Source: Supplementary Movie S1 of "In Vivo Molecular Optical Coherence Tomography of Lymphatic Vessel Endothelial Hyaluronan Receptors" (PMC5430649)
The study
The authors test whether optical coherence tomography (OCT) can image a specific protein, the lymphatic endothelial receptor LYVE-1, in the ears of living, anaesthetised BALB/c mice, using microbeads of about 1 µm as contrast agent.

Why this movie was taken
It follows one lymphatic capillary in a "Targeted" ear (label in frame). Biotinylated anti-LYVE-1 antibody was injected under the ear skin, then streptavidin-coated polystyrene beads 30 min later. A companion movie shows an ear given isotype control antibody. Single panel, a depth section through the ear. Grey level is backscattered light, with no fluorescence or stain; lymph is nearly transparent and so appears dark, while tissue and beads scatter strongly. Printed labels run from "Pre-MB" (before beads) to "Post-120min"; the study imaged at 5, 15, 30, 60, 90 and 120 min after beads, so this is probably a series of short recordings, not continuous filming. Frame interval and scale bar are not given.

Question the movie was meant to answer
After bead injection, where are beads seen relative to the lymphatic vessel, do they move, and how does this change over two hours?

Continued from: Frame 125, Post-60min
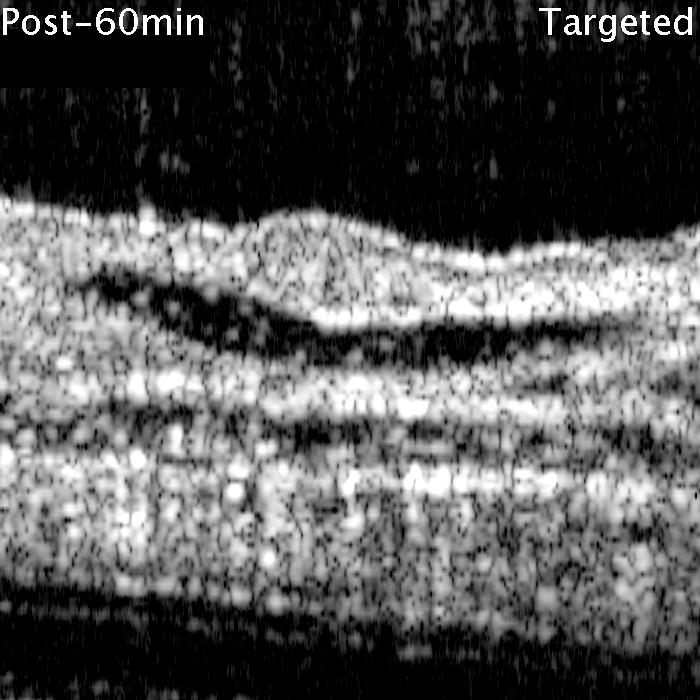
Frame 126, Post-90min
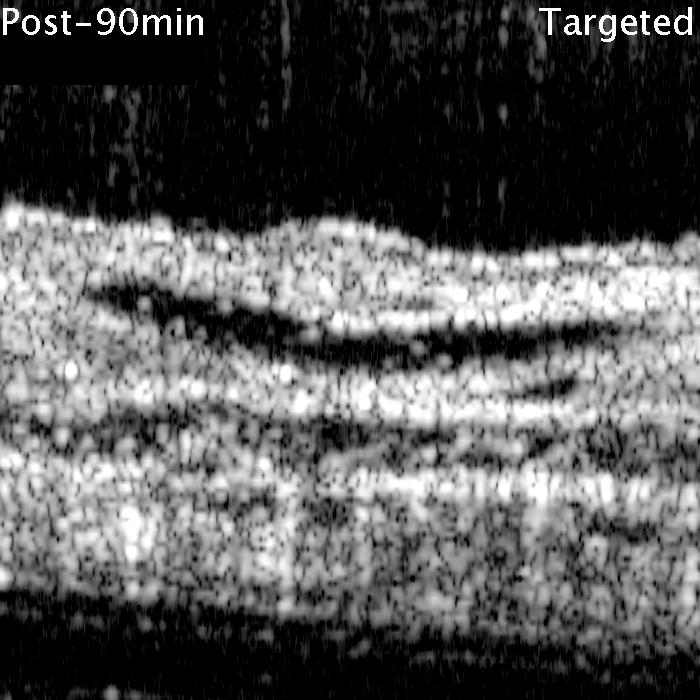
The lymphatic's remaining scatterers in the sloping part now lie mostly beside its walls, with small bumps along the deep wall and two spots close to the roof, one near the tapered end and one at the bend. The mid-lumen spots that stood there at 60 minutes are gone. The straight part differs: one rounded spot stands in clear lymph and another lies just above the deep wall, so free or side-wall beads are still present.

Settling cannot explain spots near the roof, so anti-LYVE-1 attachment is possible there, but neither proximity to a wall nor a single frame shows that a bead is held. The spot near the tapered end sits close to where a similar one lay at 60 minutes, although the gap prevents proof that it is the same bead.

The sloping lumen is also slightly shallower, perhaps because the injected fluid has drained. However, the wedge-shaped skin detail has faded and the slit below is sharper, so the section has shifted again; native wall tissue cut obliquely could mimic wall-attached beads. No continuous bead coat is visible.

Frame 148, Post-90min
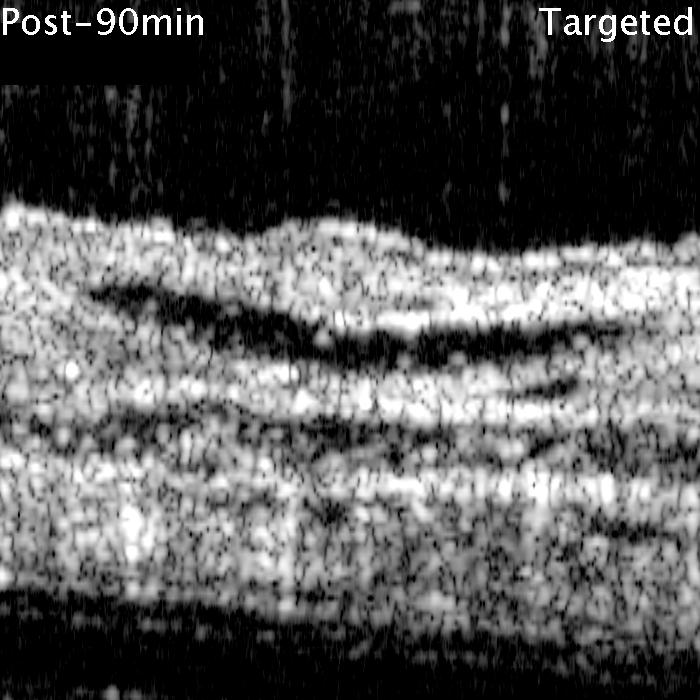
Lymph moves again at 90 minutes, and it carries the beads with it. Through the first third of the recording the spots shift together toward the straight end: those near the sloping end by about half a spot width, a mid-lumen spot in the straight part and another near its far end by nearly two. Then they stop, and several slip back a little. The walls of the vessel stay where they were, so this is movement of the contents. A brief push, as from a breath or a contraction of a collecting vessel downstream, followed by partial backflow, would explain it; which one cannot be told here.

At the bend, the scatterer near the roof takes part in this. It moves on by about one spot width as it fades, and a spot is seen again close to its first site after the contents slip back. If this is one bead or clump, it has travelled too far for a fixed antibody–streptavidin link, which is only tens of nanometres long. The spots near the roof, which I read as possible anti-LYVE-1 attachment, therefore look free or very loosely held. A second spot a little up the slope behaves similarly, brightening once the movement stops.

The vessel keeps its calibre and the slit beneath stays open. No continuous bead coat has formed.

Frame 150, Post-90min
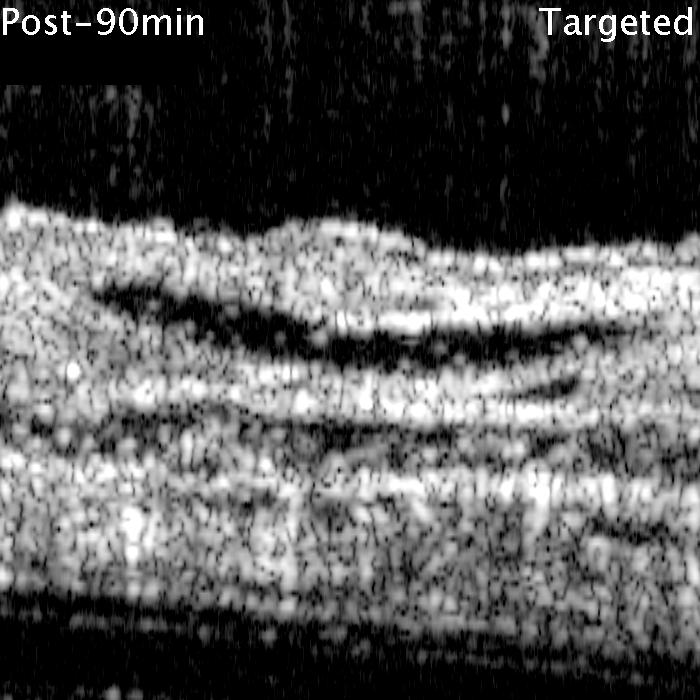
The lymphatic's few remaining beads are near the end of the small backward slip, with no net entry or clearance. The spot at the bend is back near the roof where it stood at the start of the recording; it dims partway through and ends visible again, though less distinct. Its return is explained by the contents having been pushed along and then slipping back, so it does not need a tether. An anti-LYVE-1 bond would have to hold it while its neighbours moved, and it did not stay put.

A small jerk of the whole ear, probably a breath, falls at the end of this interval and is enough to account for the changes in brightness. The spot in the straight part that had faded is faintly visible again, ahead of where it began. Small bumps along the deep wall broadly keep their places, as either attached beads or uneven native wall would. The vessel keeps its calibre and the slit beneath stays open. Still no continuous bead coat has formed, and non-specific sticking would look the same as specific binding for any bead that is held.

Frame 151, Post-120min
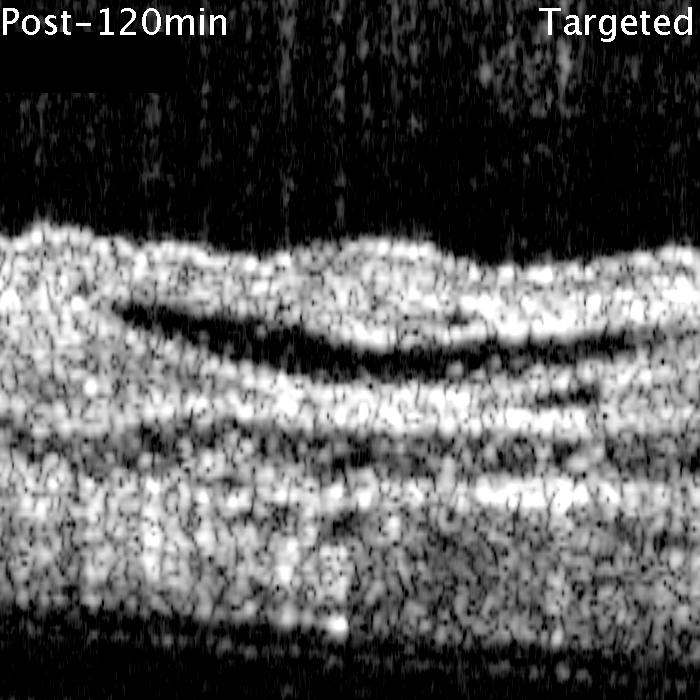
The lymphatic is nearly clear of suspended beads at 120 minutes, consistent with slow clearance finishing. The scatterer at the bend, which was seen repeatedly at 90 minutes, no longer projects into the lumen, and the roof there is smooth. It may have been carried away, or a changed section may have missed it, since the slit below is less distinct and the opposite skin looks different.

One weak spot remains beside the roof of the sloping part. A bead held by anti-LYVE-1 is possible, but the gap prevents identifying it with any earlier one, and the roof spots seen at 90 minutes moved with the lymph; non-specific sticking, a drifting bead or a native wall fold would look similar. In the straight part, another small spot borders the deep wall.

The sloping lumen keeps about the depth it had at 90 minutes. The vessel therefore neither refills nor collapses, although the shifted section limits the comparison. No continuous bead coat is visible, so any lasting attachment here is sparse.

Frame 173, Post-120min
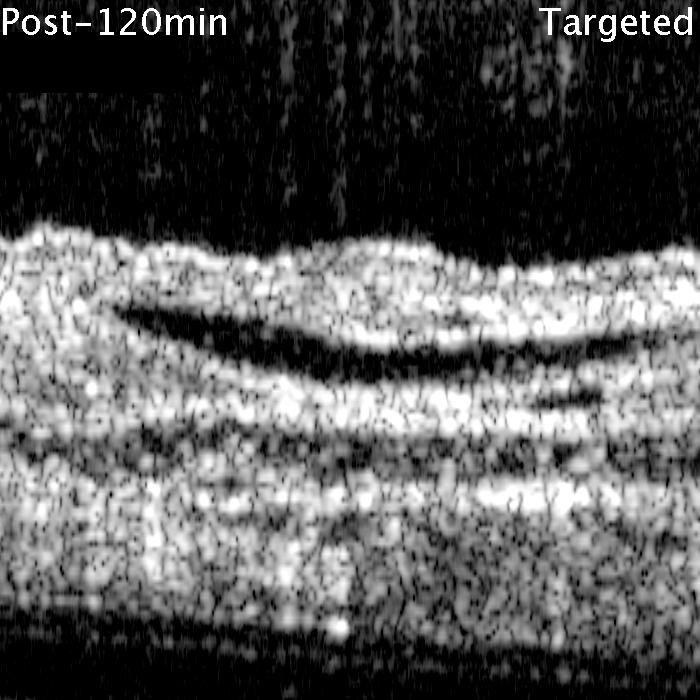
The lymphatic still holds a few probable beads or small clumps at 120 minutes, so clearance is nearly, but not fully, complete. In the straight part, a scatterer beside the deep wall dims, brightens into a rounded spot, advances along the vessel by more than half its own width, and is faint at the end. Several weaker spots in the sloping part advance by a smaller amount in the same direction, toward the straight end, while the walls stay put. That shared movement fits a slow residual lymph flow, as at 15 and 30 minutes, and argues against these beads being firmly held by anti-LYVE-1.

Some of the dimming coincides with brief jerks of the whole ear, about ten frames apart and probably breaths; the rest could be interference within a jiggling clump. The weak roof spot I offered as possible anti-LYVE-1 attachment is no longer distinct, so its support for binding weakens. The lumen keeps its calibre and open slit beneath.

Over two hours, this vessel shows early filling with flowing beads, mostly rapid clearance and a sparse remnant that mainly creeps with the lymph. LYVE-1 retention is not established from this section alone.

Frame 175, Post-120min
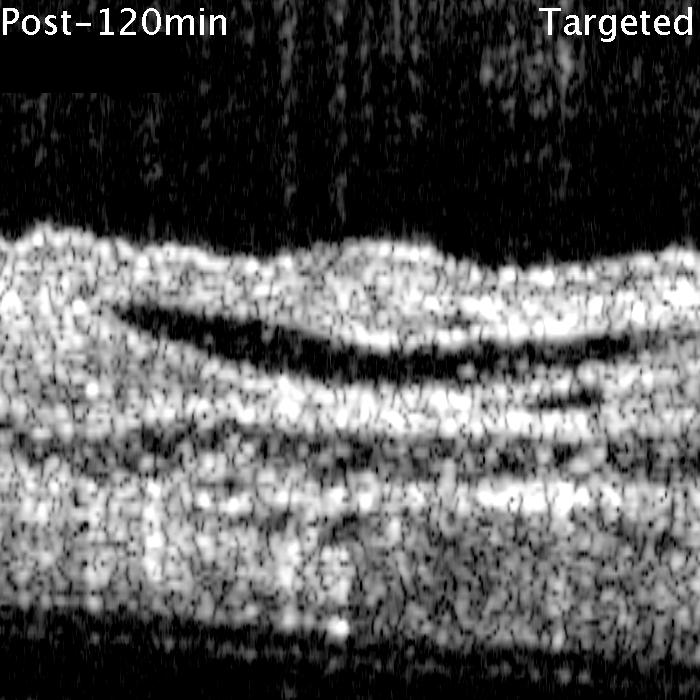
The lymphatic's probable bead or clump in the straight part is still there. The rounded scatterer beside the deep wall becomes distinct again by the end, with clear lymph above it, so its fading was dimming, or a brief move out of the section, and not departure. It holds its place over these few frames, which the slow creep of this recording would allow. Having advanced during the recording, it is more simply a bead near the floor in very slowly moving lymph than one fixed by anti-LYVE-1 or by non-specific sticking, though a hold that slips cannot be excluded.

A fainter spot appears below the roof of the sloping part, too weak to separate from flicker or to revive the case for attachment there. The vessel keeps its calibre and open slit, and the deep landmarks hold still. At two hours a few beads linger without a continuous wall coat, and the isotype-control ear is needed to judge whether LYVE-1 holds any of them.

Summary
An initial lymphatic generally takes up interstitial fluid through flap-like endothelial junctions and passes it to collecting vessels. Before beads, this capillary held clear, scatter-free lymph. By 5 minutes after injection, scattering material, very probably beads, filled most of the lumen and part of the slit beneath, leaving a clearer strip under the roof. The vessel was deeper, and its contents streamed from the tapered, sloping end past the bend toward the straight end, probably driven by injection pressure.

By 15 minutes most of this load had gone, and the remaining beads showed as separate spots that crept the same way, roughly thirty times slower per frame. They still crept at 30 minutes, had almost stopped at 60, moved forward together and then slipped back a little at 90, and crept again at 120. The number of steady spots fell from about 16 at 15 minutes to 9 or 10 at 30 and 60, and 5 at 90 and 120. The vessel showed no contraction. Small jerks of the whole ear, about every ten frames, are probably breathing and explain some fading of spots.

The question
Beads appear inside the lymphatic: throughout the lumen at 5 minutes, as scattered spots at 15 and 30, and as a sparse remnant afterwards. They do move. The 5-minute frames show directed flow clearly; the 15-, 30- and 120-minute frames show slow drift in the same direction, and the 90-minute frames a push and partial return. Only at 60 minutes do nearly all stay put, which either attachment or still lymph would explain. Speeds cannot be given without a frame interval.

LYVE-1 binding is therefore not established here. In the companion control ear the vessel was still largely bead-filled at 15 minutes, mostly clear by 30, and kept only one or two steady spots from 60 minutes. The targeted vessel kept more, but one section of one vessel each, without matched bead doses, cannot settle the matter. The companion three-dimensional rendering of a targeted ear at 90 minutes marks beads as separate dots along the lymphatics, so the lack of a continuous coat here does not rule out binding.

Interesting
First, flow slows sharply between 5 and 15 minutes, in step with the vessel becoming shallower. Injection pressure may drive lymph until it drains. The slowing is fairly certain, its cause is not. Timed OCT during injections of different volume would test this.

Second, at 90 minutes the contents move forward and partly back while the walls stay still. Breathing, or contraction of a collecting vessel downstream, could do this; confidence in either is low. Recording respiration and collector diameter together with the bead tracks would separate them.

Third, at 60 minutes beads standing in mid-lumen hardly move. They may be held on side walls, or the lymph may be still; confidence is low. Volumetric OCT to find the walls, with gentle massage to drive flow and isotype or blocking controls, would show which beads resist being carried.

